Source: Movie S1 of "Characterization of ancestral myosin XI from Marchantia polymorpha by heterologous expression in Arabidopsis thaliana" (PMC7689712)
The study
The authors take a myosin XI, an actin-based motor protein, from the liverwort Marchantia polymorpha, measure its motor properties in vitro, and express it in Arabidopsis cultured cells and in Arabidopsis myosin XI mutant plants to test what it can do there.

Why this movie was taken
It is part of the basic description of the liverwort protein in a foreign plant cell. A cell of the Arabidopsis suspension culture line Alex transiently expresses full-length Marchantia myosin XI (short splice form, Mp8g04010.2) fused to GFP, driven by the CaMV 35S promoter. No drug treatment is mentioned for this movie. Green is the GFP fusion protein; there is no second marker, so actin and organelles are not labelled. Single panel, spinning-disk confocal time-lapse, one image every 0.5 s, 61 frames (about 30 s), played at real time. No clock is printed. Scale bar 10 µm. The caption does not say which depth of the cell is shown.

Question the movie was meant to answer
How is the GFP-tagged myosin distributed in the cell, and does that distribution change over time?

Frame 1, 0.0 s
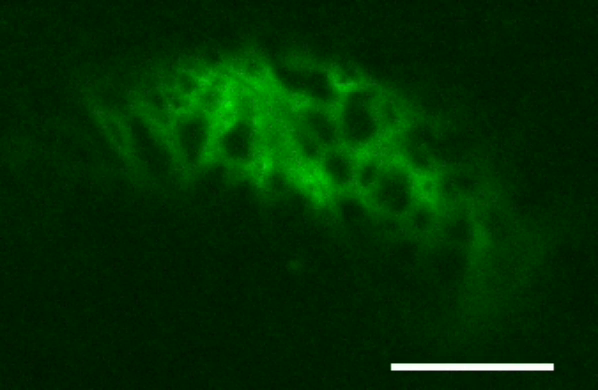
Myosin XI is the motor behind most organelle movement and cytoplasmic streaming in plants: its paired heads burn ATP to step along actin filaments while its tail holds cargo, and the moving cargo drags cytosol along. In this cultured Arabidopsis cell, a strong promoter drives production of the liverwort version fused to GFP, alongside the cell's own myosins XI. The experiment asks where this foreign motor settles, and whether its pattern moves or reorganises within half a minute.

At the start, the fusion protein is spread through a sheet of cytoplasm as a continuous meshwork, with a diffuse component and brighter strands and patches, rather than sitting mainly on discrete puncta. The mesh surrounds rounded signal-free spaces, mostly about 1.5–2 µm across, which the motor does not enter; these are probably plastids, other large organelles or small vacuole lobes. Toward one end of the cell, thin, roughly parallel strands suggest motor along actin bundles, but narrow cytoplasmic strands would look similar, and actin is unlabelled. Near the opposite end, the motor outlines a smaller dark-centred body as a ring about 1 µm across. The large dark area beside the sheet may be central vacuole or simply lie outside the optical section. One frame cannot separate actin-bound motor from freely diffusing motor, nor show whether anything is moving.

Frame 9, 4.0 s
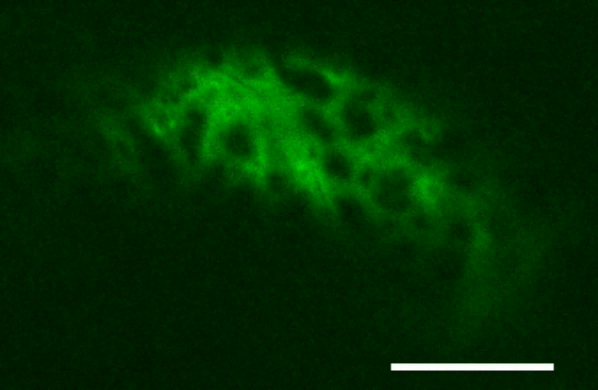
A small bright body rich in the fusion protein now runs along the margin of the cytoplasmic sheet, near the end with the thin parallel strands. It can be followed from 2.5 to 4.0 s, covering about 3 µm at a steady 2 µm/s toward the large dark area, and a second spot lies beside it at 4.0 s. A straight run at constant speed suits a vesicle or motor cluster carried along an actin track. Whether the liverwort motor pulls it or rides on cargo moved by the cell's own myosins cannot be told.

Around it, the cytoplasm is reworked locally on a framework that mostly stays put. The larger excluded bodies in the middle of the sheet hardly shift in 4 s, so neither they nor the cell is drifting much. A strand beside one of these bodies grows brighter and sharper by about 2.5 s, then fades by 4.0 s, and the thin strands at the end of the cell change shape and dim. This fits active streaming, though strands slipping through the focal plane would look similar. The rest of the motor shows no steady direction of travel.

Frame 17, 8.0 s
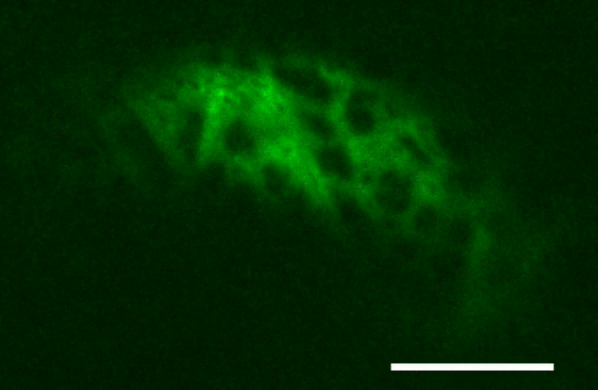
The bright body at the sheet's margin completes its run: it keeps to 2 µm/s until 5.5 s, adding almost 3 µm on the same straight line, and is lost by 6.0 s where the margin tapers. With the part before 4.0 s this makes nearly 6 µm in 3 s, strong evidence for transport along one track. A second bright spot, just above a central body, behaves differently, staying within a few tenths of a micrometre from 4.5 to 6.0 s and gone by 6.5 s. Some motor-rich bodies therefore run while others sit still, as expected if only some are engaged with actin.

Most of the motor stays in strands and haze. A broad band beside the central excluded bodies keeps its place and oblique orientation, with fine parallel lines around 4.0–4.5 s and again at 7.5 s; actin bundles decorated by the motor would look like this, but so would cytosol between ER membranes. The strand between two excluded bodies brightens again by 7.0–7.5 s, so its fading was reversible.

The motor also outlines small dark-centred organelles: a ring beside an excluded body at 5.0–5.5 s, and another near the opposite end that hardly moves. Close to that one, a rounded excluded space flattens into a curved slit about 2 µm long, as a soft vacuole lobe could.

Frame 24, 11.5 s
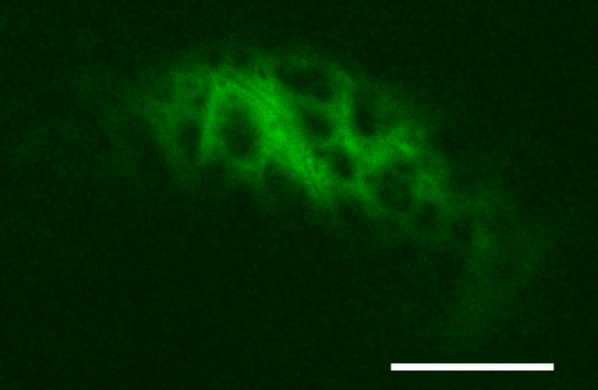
Small organelles keep passing through the streaming cytoplasm, outlined by the fusion protein as dark centres with bright rims. A ring about 1 µm across sits in the strand between two excluded bodies at 8.5 and 9.0 s and is gone by 10.0 s. An elongated one at the edge of the broad band persists from about 9.5 to 11.0 s, shifting roughly half a micrometre to a micrometre. The ring near the opposite end stays in place throughout. They are the size of mitochondria or peroxisomes. The rims could be motor bound to the organelle surface or just cytosolic motor squeezed around it, so cargo binding is not shown.

The band keeps its course, and fine parallel lines run along its upper part from 10.0 s, strengthening the case for a stable track there.

The larger bodies deform while staying roughly in place: one beside the band widens slightly, from about 2.0 to 2.3 µm, while a central one is pinched to little more than 1 µm at 10.0 s, where a motor-bearing strand divides it from a narrow gap, and then partly recovers. Soft vacuole lobes, or rounded bodies moving through the optical section, would explain this.

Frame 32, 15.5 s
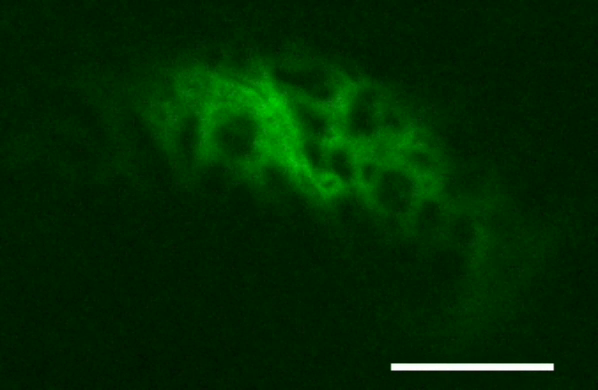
A small organelle outlined by the motor now makes a short, directed run and then stops. It is a signal-free body with a bright rim, about 1 µm across, distinct at the margin of the broad band by 13.5 s; a dark spot 1 µm further up the margin at 13.0 s is probably the same organelle. From 13.5 s it moves about 1.3 µm toward the band's tip, at first near 1.4 µm/s, then about 0.6 µm/s, and is almost still from 15.0 to 15.5 s. That path suits myosin-driven transport along actin, followed by detachment or an obstacle. The speed alone does not decide it: in Nicotiana leaf cells, organelles and an inert tracer of cytosolic flow alike average 0.6–1.5 µm/s (PMC4591342). The rim travels with the organelle, yet cytosolic motor displaced around it would too.

Behind it the cytoplasm gives way: a new signal-free space opens between the band and the central excluded body at about 14.0 s and reaches roughly 0.6 µm² by 15.5 s. Beyond it, the band's tip loses its straight parallel lines and narrows into a strand that curls round the organelle. The upper band keeps its course and fine lines, so the main track persists while its end remodels.

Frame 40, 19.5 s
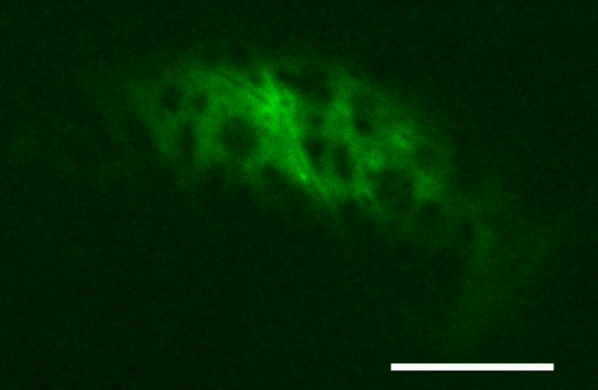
The small organelle at the band's tip sets off again, turns aside and then doubles back. Its rim stretches open at 16.0 s, and the ring then moves about 1.9 µm between the excluded bodies by 17.5 s, at 1–2 µm/s, leaving the band's line. It creeps until 18.0 s, then heads out again, away from the band, covering about 1.8 µm by 19.0 s at nearly 2 µm/s, and is still at 19.5 s. Each position is within 1 µm of the last, so this is probably one organelle throughout. A neighbouring dark body less than 1 µm away stays put, which argues against the cytoplasm flowing as one. Switching between actin tracks of different orientation, or very local flow, would explain the turns.

The excluded bodies yield around it: the original central body shrinks to about a third of its size by 17.0–17.5 s and recovers by 19.5 s, while the new space beside the band grows to about 1.5 µm².

With the organelle gone, the band's tip straightens and its fine parallel lines return from 17.0 s, so the track probably persisted beneath the curl. By 19.5 s a bright spot sits on this stretch, perhaps concentrated motor or a small organelle. Two dark-centred bodies of about 1–1.5 µm appear by 19.0–19.5 s at the end of the cell where the thin parallel strands lay.

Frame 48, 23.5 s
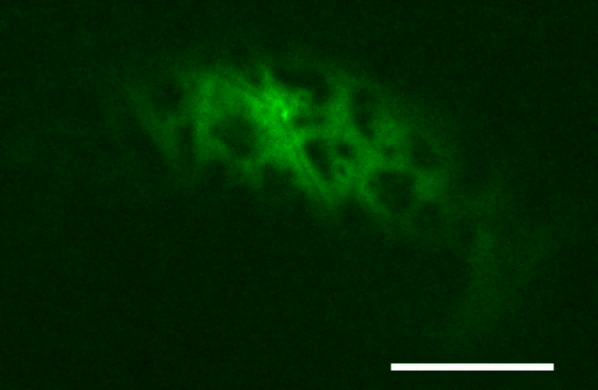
A small bright body carrying or enriched in the fusion protein now makes a long, stop-and-go run. The spot on the band's tip at 19.5 s travels back up the band, away from the tip, covering about 4 µm by 23.5 s. It starts near 1.6 µm/s, slows to about 0.5 µm/s from 20.5 to 22.0 s, then recovers to about 1.2 µm/s. This motion along the fine lines suits a motor-bearing vesicle or motor cluster on actin, although the foreign motor may be only a passenger of the cell's own myosins. The ring-shaped organelle ran the opposite way along the band's margin at 13.5–15.5 s, so if both are myosin-driven, the band contains actin of mixed polarity.

That ring, probably the same organelle that stopped beyond the tip at 19.0 s, rests until 20.0 s, creeps about 0.9 µm back toward the band by 22.0 s, then moves about 1.5 µm in between the excluded bodies by 23.5 s. It thus re-enters the region it left at 18.5 s. Its bright rim stays intact beside signal-free space, favouring a thin motor-containing sheath without proving membrane binding. The original central excluded body shrinks to about a quarter of its area as the ring arrives, so this region is being reshaped.

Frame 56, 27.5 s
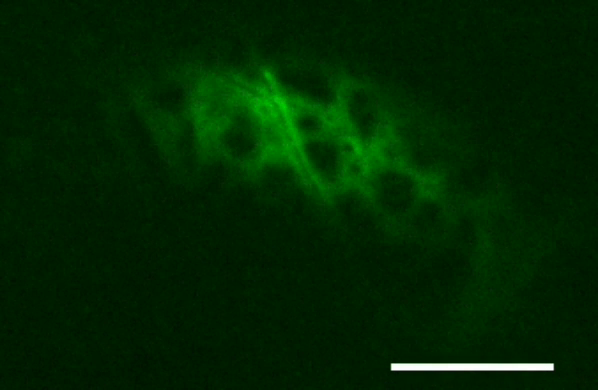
The bright body enriched in the fusion protein continues up the band at about 1 µm/s until 25.5 s, then slows and is almost still from 27.0 s near the end of the fine line, about 2.7 µm further on. From 25.0 s it looks more like a short streak than a spot, so its identity is less certain. Running out of track or detaching from actin could both explain the stop.

Along its path, motor-bearing cytoplasm sharpens into a nearly continuous strand about 9 µm long, with paired fine lines that persist after the body has passed. This strengthens the case for actin bundles beneath, although cytosol squeezed between elongated membranes would still fit. On one side the strand is bordered by the space that opened at 14.0 s, which grows from about 1.7 to 2.5 µm² and becomes the main excluded body here, as the original central one has vanished from this section by 24.0 s.

The ring-shaped organelle probably advances in two short steps beside this space, about 0.6 µm by 24.0 s and 0.7 µm between 25.0 and 25.5 s, with little movement between them. A signal-free gap beside it opens from 24.0 s and shrinks by 27.5 s. The motor's overall distribution stays diffuse and strand-like while local traffic starts and stops.

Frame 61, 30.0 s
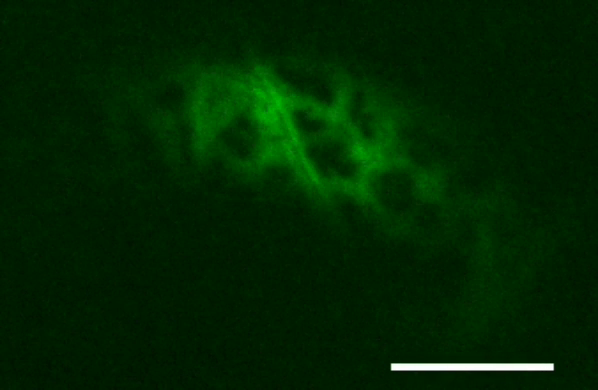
Organelle traffic continues to the end of the movie, and neighbouring organelles behave differently. A ring-shaped organelle, about 1 µm across, moves through the strand bordering the main excluded body. It is probably the one followed earlier, although two rings at 27.5 s make this uncertain. It covers about 2.6 µm from 27.5 to 29.0 s, near 1.8 µm/s, away from the long strand and out past the excluded bodies, then is no longer distinct. If it is the same organelle, it has reversed and is retracing the way it came in at 22–25.5 s, so it either changed tracks or was carried by shifting local flow. A similar ring beside the long strand barely moves, so the whole cytoplasm is not flowing together.

The strand keeps its course and fine lines. Its upper end fades at 30.0 s, too late to tell loss from refocusing. The excluded space beside it grows further, from about 2.5 to 3.5 µm²; thin wisps cross it at 29.0–29.5 s, while the cytoplasm separating it from its smaller neighbour thins.

Over 30 s, the motor's overall distribution, diffuse with strand-like enrichment, persists while its local pattern changes constantly. Actin binding, cargo binding and the foreign motor's own contribution to movement remain untested here.

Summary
Myosins XI walk along actin and drag organelles, which stirs plant cytoplasm. In this Arabidopsis cell, the liverwort motor fused to GFP fills a cytoplasmic meshwork around signal-free bodies, probably organelles or vacuole lobes, with brighter strands that may follow actin. The clearest transport comes early: from 2.5 to 5.5 s a bright body runs nearly 6 µm along the sheet's margin at a steady 2 µm/s. Small dark-centred organelles are outlined from the start. One moves along the main band's margin, stops by 15.5 s, turns in between the excluded bodies by 17.5 s, and runs out again by 19.0 s; what is probably the same organelle returns at 22–25.5 s and leaves once more by 29 s. From 19.5 s another bright body travels up the band, about 4 µm by 23.5 s and 2.7 µm more before stalling near 27 s. Motor-bearing cytoplasm along its path sharpens into a strand with paired fine lines, still present at 30 s. A ring beside that strand barely moves meanwhile. Stop-and-go transport on persistent actin tracks best explains this, but nothing here shows which myosin powers it.

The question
The movie answers partly. The motor's distribution is clear in this optical section: mostly diffuse cytoplasmic signal, enriched in strands, with few discrete spots and none inside the larger excluded bodies (0.0, 8.0, 30.0 s). It also changes over time: the overall pattern persists, but strands, rims and spots rearrange within seconds (compare 15.5, 23.5 and 30.0 s). Total signal falls by about 44% by 30 s, steadily, as bleaching would do; the end with thin parallel strands loses about 70%, so cytoplasm there probably also thinned or left focus. In the study's companion movie of another cultured cell, the fusion partly follows ER strands and also rings dark organelles; in petiole cells using a native promoter it forms many more spots, so heavy expression may add to the haze here. Without actin or organelle markers or free GFP, this movie cannot separate bound motor from cytosol.

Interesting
Bright, motor-rich bodies run straight while much of the motor does not (2.5–5.5 s, 19.5–27 s). The steady 2 µm/s run is slower than the roughly 3 µm/s mean of the main myosin cargo compartment in Nicotiana, but faster than the 0.6–1.5 µm/s means of organelles and an inert flow tracer there (PMC4591342). Transport on actin is likely; which motor pulls is open. Test: track many spots with Lifeact, with and without latrunculin B, in cells expressing the active or a motor-dead version.

One ring-shaped organelle probably shuttles in and out between the excluded bodies, with neighbours still (16–29 s). If myosin-driven, it meets actin of differing polarity; its rim may be bound motor or only surrounding cytosol. Moderate confidence in the path, low in binding. Test: mitochondrial and peroxisomal markers with actin, free GFP and a tailless motor.

A signal-free space opens beside the band at about 14 s and reaches 3.5 µm² by 30 s, while the original neighbouring body vanishes by 24 s and the broad band becomes a narrow strand. Actin bundling or a swelling vacuole lobe could squeeze the cytoplasm. The reshaping is fairly certain in this section, but its cause is not, and focal drift could contribute. Test: fast z-stacks with actin and tonoplast markers, comparing cells expressing the motor, free GFP or a motor-dead version.

